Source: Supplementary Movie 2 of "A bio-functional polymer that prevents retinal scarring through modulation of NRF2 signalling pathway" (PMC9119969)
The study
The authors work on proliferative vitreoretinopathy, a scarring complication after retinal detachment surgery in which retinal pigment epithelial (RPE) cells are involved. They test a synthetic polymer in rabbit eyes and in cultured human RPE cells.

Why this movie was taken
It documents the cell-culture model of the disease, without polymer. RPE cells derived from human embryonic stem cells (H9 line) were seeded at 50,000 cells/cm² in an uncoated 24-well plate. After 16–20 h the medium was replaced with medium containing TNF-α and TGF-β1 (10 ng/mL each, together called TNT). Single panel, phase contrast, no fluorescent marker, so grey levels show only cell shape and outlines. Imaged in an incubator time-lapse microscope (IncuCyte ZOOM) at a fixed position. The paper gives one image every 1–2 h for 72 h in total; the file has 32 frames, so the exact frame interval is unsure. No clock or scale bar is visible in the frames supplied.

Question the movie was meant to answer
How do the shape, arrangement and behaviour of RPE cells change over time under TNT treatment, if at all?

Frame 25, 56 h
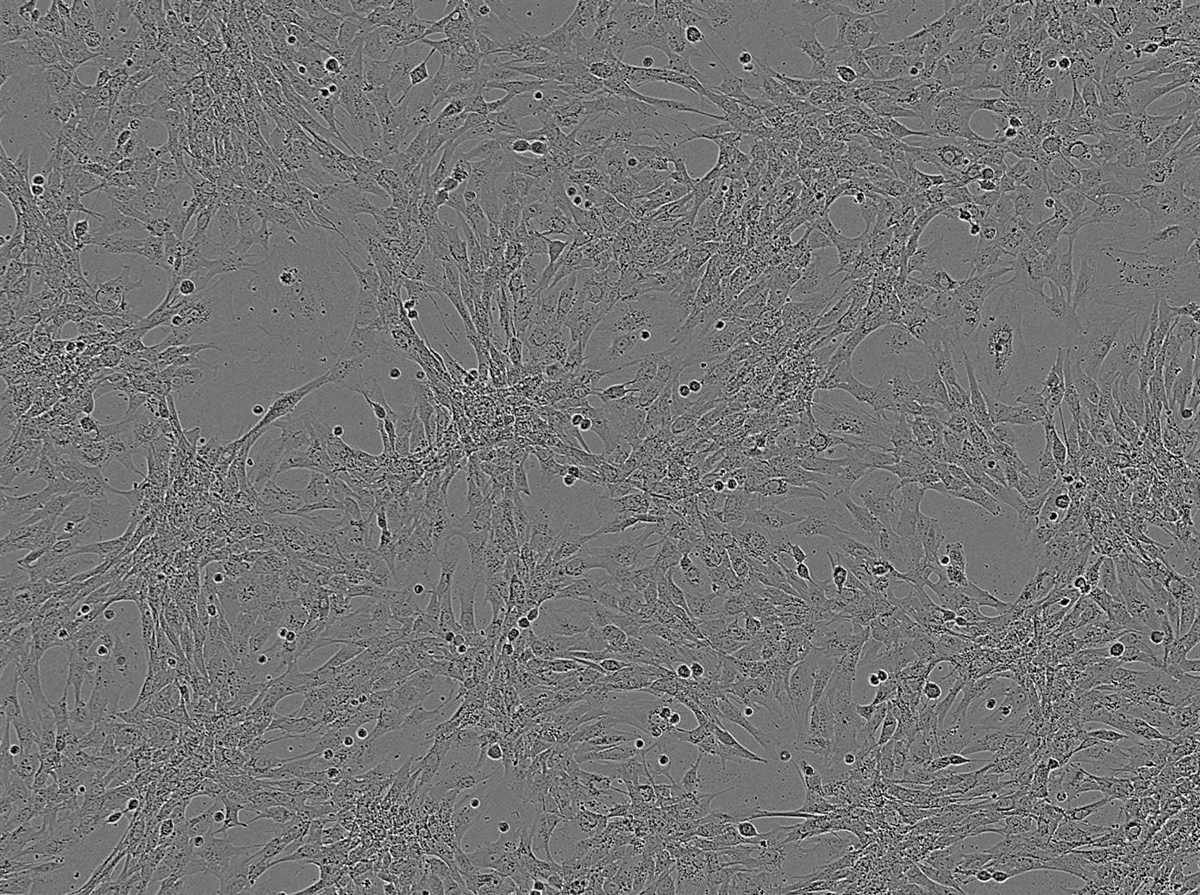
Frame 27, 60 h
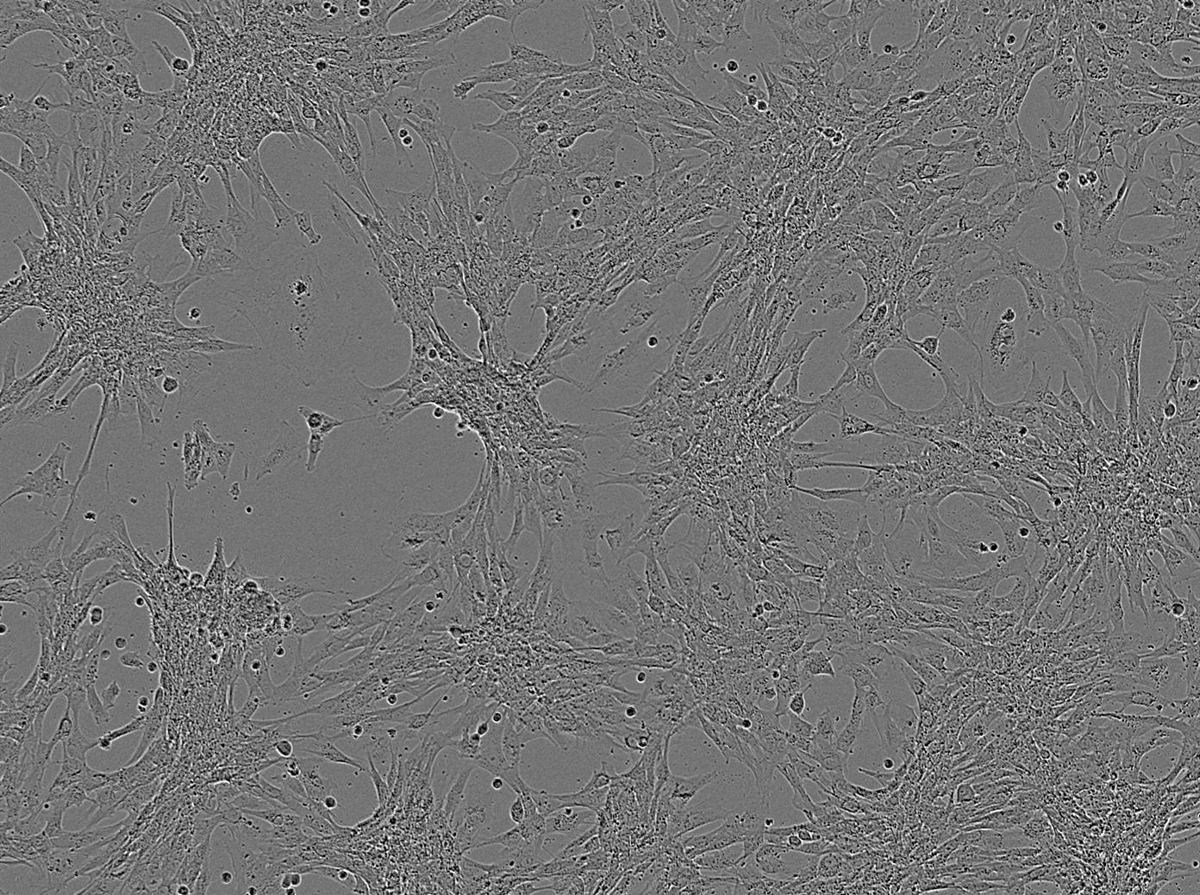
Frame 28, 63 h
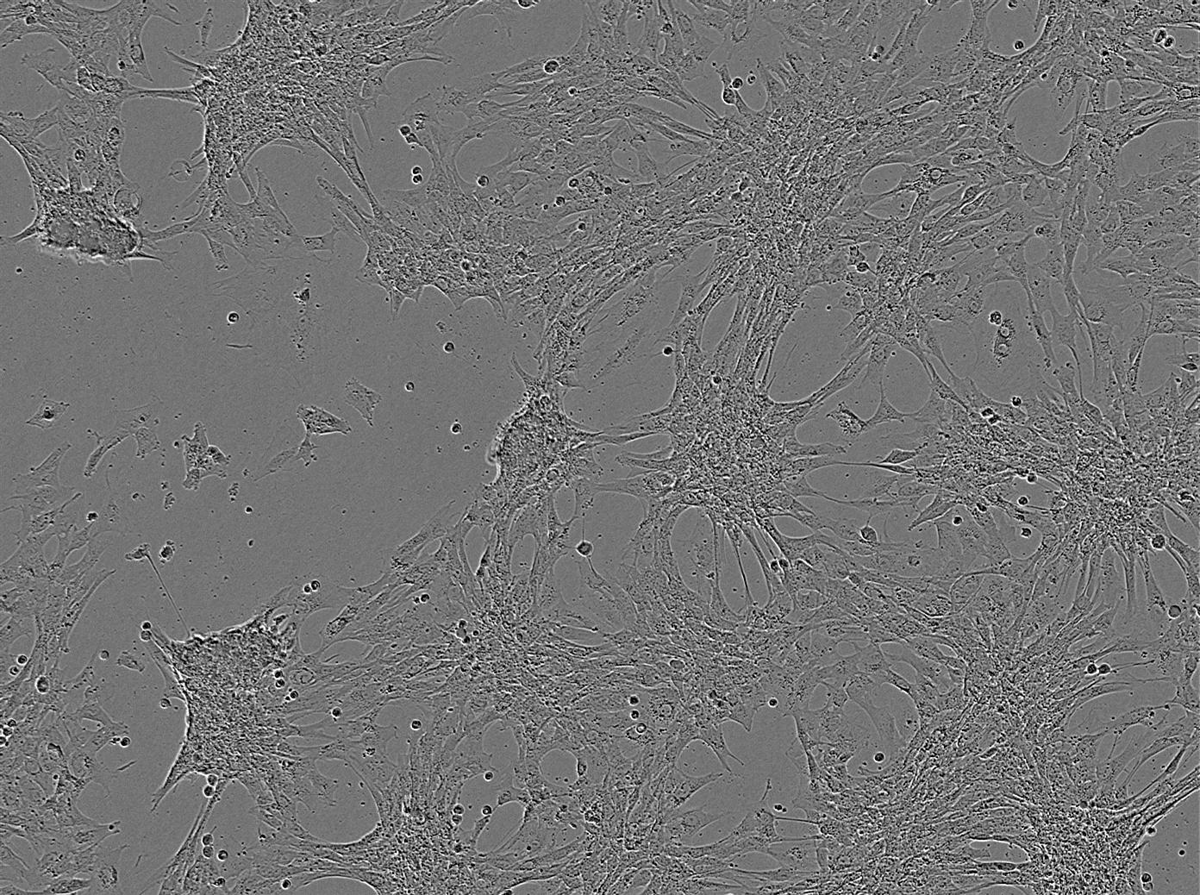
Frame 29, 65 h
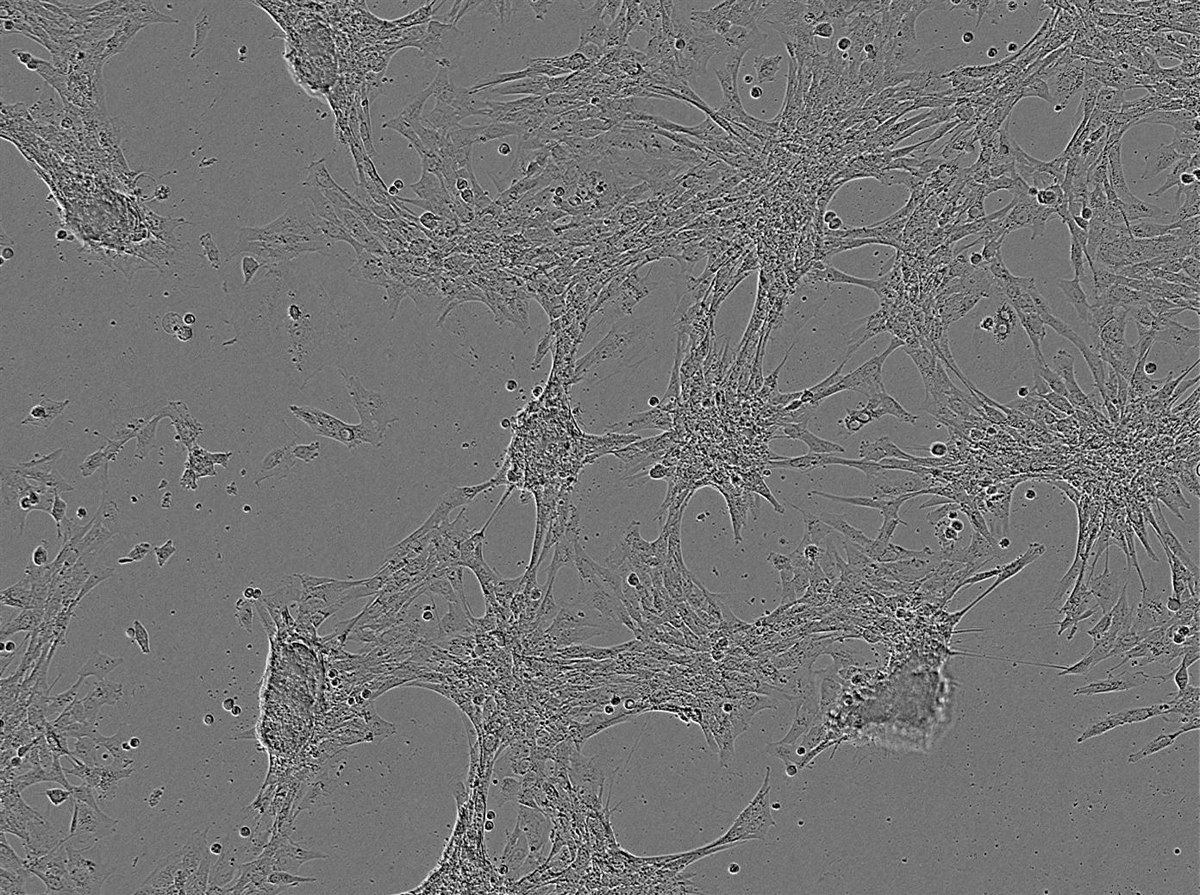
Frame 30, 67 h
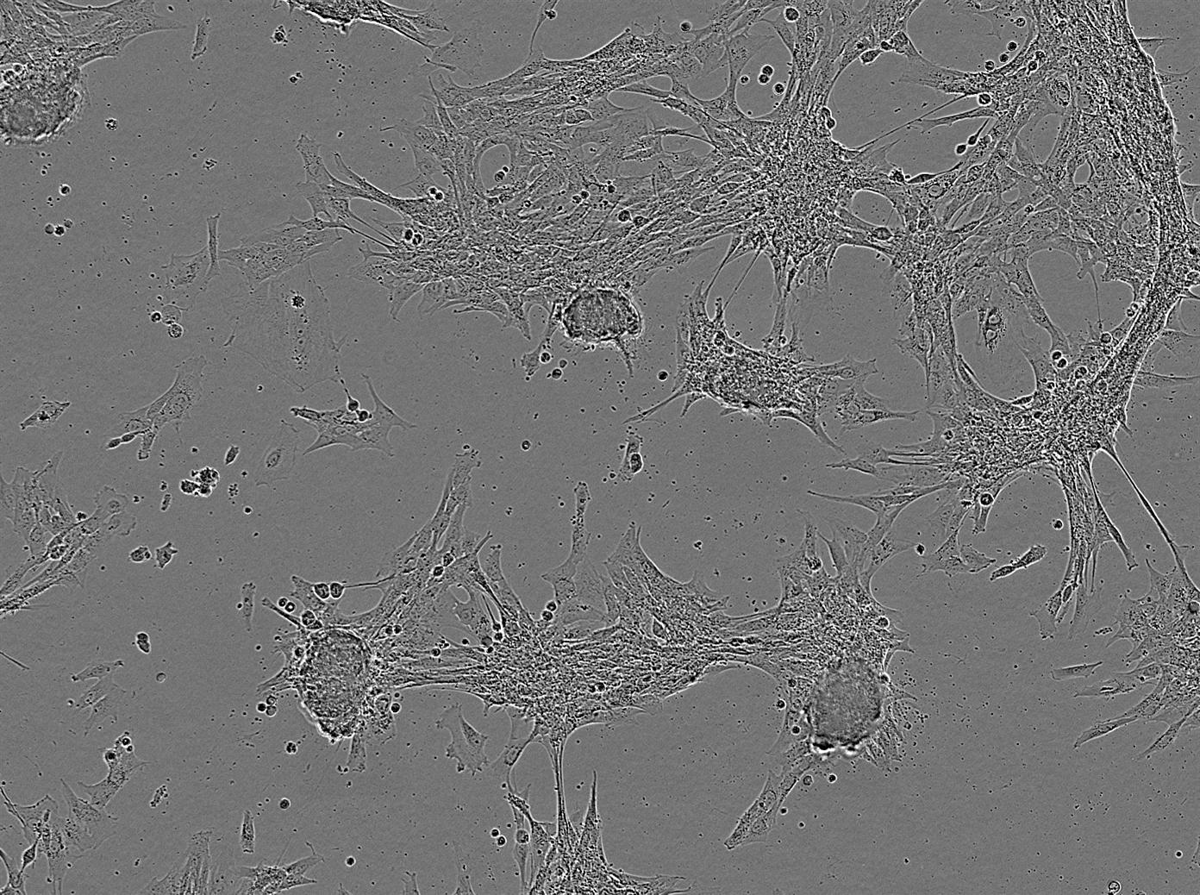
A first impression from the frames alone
The connected RPE layer stores tension for hours, then fails region by region and becomes separate thick aggregates. Seen: cells gather into nodes and taut strands by 56 h without much clearing. A tear opens at 58-60 h, the lower-right corner clears by 65 h, central links fail by 67 h, and the right side collapses at 67-72 h. My rough estimates of cleared plastic (about 10% at 60 h, 30% at 65 h, 60% at 72 h) suggest fairly steady loss rather than runaway acceleration, although each local break takes no more than one frame interval. Inference: either each break passes load to the remaining links, or many regions reach a similar adhesion limit independently. The lower-right failure lies away from the first tear, which favours at least some independent failure. Aggregation of adult RPE under these cytokines is known; the order and mode of failure is the less described part.

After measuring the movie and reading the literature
Stimulated retinal cell layer tears into clumps
In one filmed field, a sheet of human retinal pigment cells given two scar-promoting signals gathers into knots, opens first at a gap that was already thin about 14-20 hours earlier, and pulls into separate thick clumps; the source paper describes this collapse, and its physics is known from smooth muscle cells.

What could not be tested comes first. There is one TNT movie, one field, no untreated movie and no force or inhibitor data, so stored tension, load transfer and independent adhesion limits are all inference.

What is seen is clear. RPE cells under TNF-α and TGF-β1 fill the plastic, gather into nodes joined by strands, and the sheet then breaks and shrinks into thick clumps, leaving scattered cells. Sheet-free area goes from about 1% at frame 25 to 12% at 28, 28% at 29 and 65% at 32. With polymer plus TNT no such clearing occurs, although the polymer also slows proliferation. The paper's endpoint counts show no membranes without TNT.

Three details of the first reading change. The layer does not simply hold and then tear at 58-60 h: the first hole's site thins from frame 18, is the sparsest spot from frame 20, and stays spanned by thin material until bare at frame 27. Loss is slow until frame 28 (about 2 points per frame), then about 13 per frame, without exponential growth. And the lower-right failure is not evidence of independent failure, because a free edge with bare plastic is already at that corner of the field one frame earlier. The right side also clears from the border. Since the first hole is interior, one sweep from outside is not enough either.

Counting openings does not settle the mechanism. Under three masks, 15/21, 14/18 and 16/20 adjoin an earlier hole, which any growing hole would do. Only 3, 1 and 2 start both apart from earlier holes and inside the field.

One exploratory pattern remains: the first hole is thin, while later openings more often take sheet that was denser than the median (16/21, 14/18, 13/20). Against it, 4-7 openings per mask go the other way, and the shift test is robust only at frame 29, failing at 27 and 30.

The authors already report coalescing, membrane formation, contraction and lift-off, with stills and counts; the tears themselves were not found in the text, figures and supplements I read. The nearest opened paper, on smooth muscle sheets, describes hole, bridged gap, retraction, tear-off and rounding, with blebbistatin blocking clusters. This movie is best read as a new case of that behaviour in RPE. Whole-well imaging every few minutes, with timed myosin inhibition, would test the order and cause of failure.

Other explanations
1. Load passed from break to break. For: 15/21, 14/18, 16/20 new openings adjoin an earlier hole; step-up at 28-29. Against: any growing hole adjoins itself; exponential fit is worst. About 35% as contributor; untested.
2. Independent regional failure. For: 6/21, 4/18, 4/20 openings start away from earlier holes. Against: only 3, 1 and 2 of these are inside the field; the opening near (780,145) at frame 31 is the one found with all three masks. The first reader's lower-right example does not qualify. About 35% as contributor; untested.
3. Retraction entering from outside the field. For: free edges at lower right by frame 28 and right by frame 30. Against: the first hole is interior in two of three masks at frame 27 and by eye, so one sweep cannot explain everything. About 55% as contributor; needs whole-well imaging. 1-3 are not exclusive.
4. Cell death or toxicity. For: rounded cells and debris late. Against: spread surviving cells and taut strands. The LDH test in Fig. 3e covers polymer and media only, not TNT. About 5% as main cause; no death marker here.
5. Imaging artefact. Against: a check and continuous landmarks. Below 2%.

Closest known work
NEAREST: PMC10008632 (opened). Smooth muscle cell sheets: contractility opens a hole, linked to local density fluctuations and at first bridged by strained cells; modelled as brittle viscoelastic fracture; then retraction, tear-off from the substrate, rounding, several clusters; 10 µM blebbistatin blocks clusters at day 2. SAME: hole, strained bridges, retraction, tear-off, rounding. DIFFERS: here RPE, cytokine-induced, uncoated plastic. Left as new: only this sequence described in cytokine-treated stem-cell RPE with a timed early gap, in one field.
PMC5515442 (opened): TNF-α + TGF-β2 makes ARPE-19 pile into aggregates in 48-72 h; no tear order in passages read.
PMC10136838 (opened): stem-cell RPE, same cytokine type, molecular EMT; no tearing in passages read.
Seen in search only, not opened: PMC12798965, PMC8561846 (ARPE-19 TNF/TGF-β models); PMC11525174 (monolayer rupture strength).

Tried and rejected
Motion field for convergent flow before rupture: works at frame 10 (84% matched), at noise later, so silent on stored tension. Thin patches predicting later clearing: only for frame 27 from frames 24-26 (AUC 0.73-0.74, p about 0.02, uncorrected for 28 comparisons); not for frame 28; reversed for 29-30. Exponential growth: rejected. Lower-right failure as independent: rejected. Dense-first as a rule for every opening: rejected, 4-7 exceptions per mask. First density script gave no output, rerun as a check. Times assume 72 h spread evenly over 32 frames.

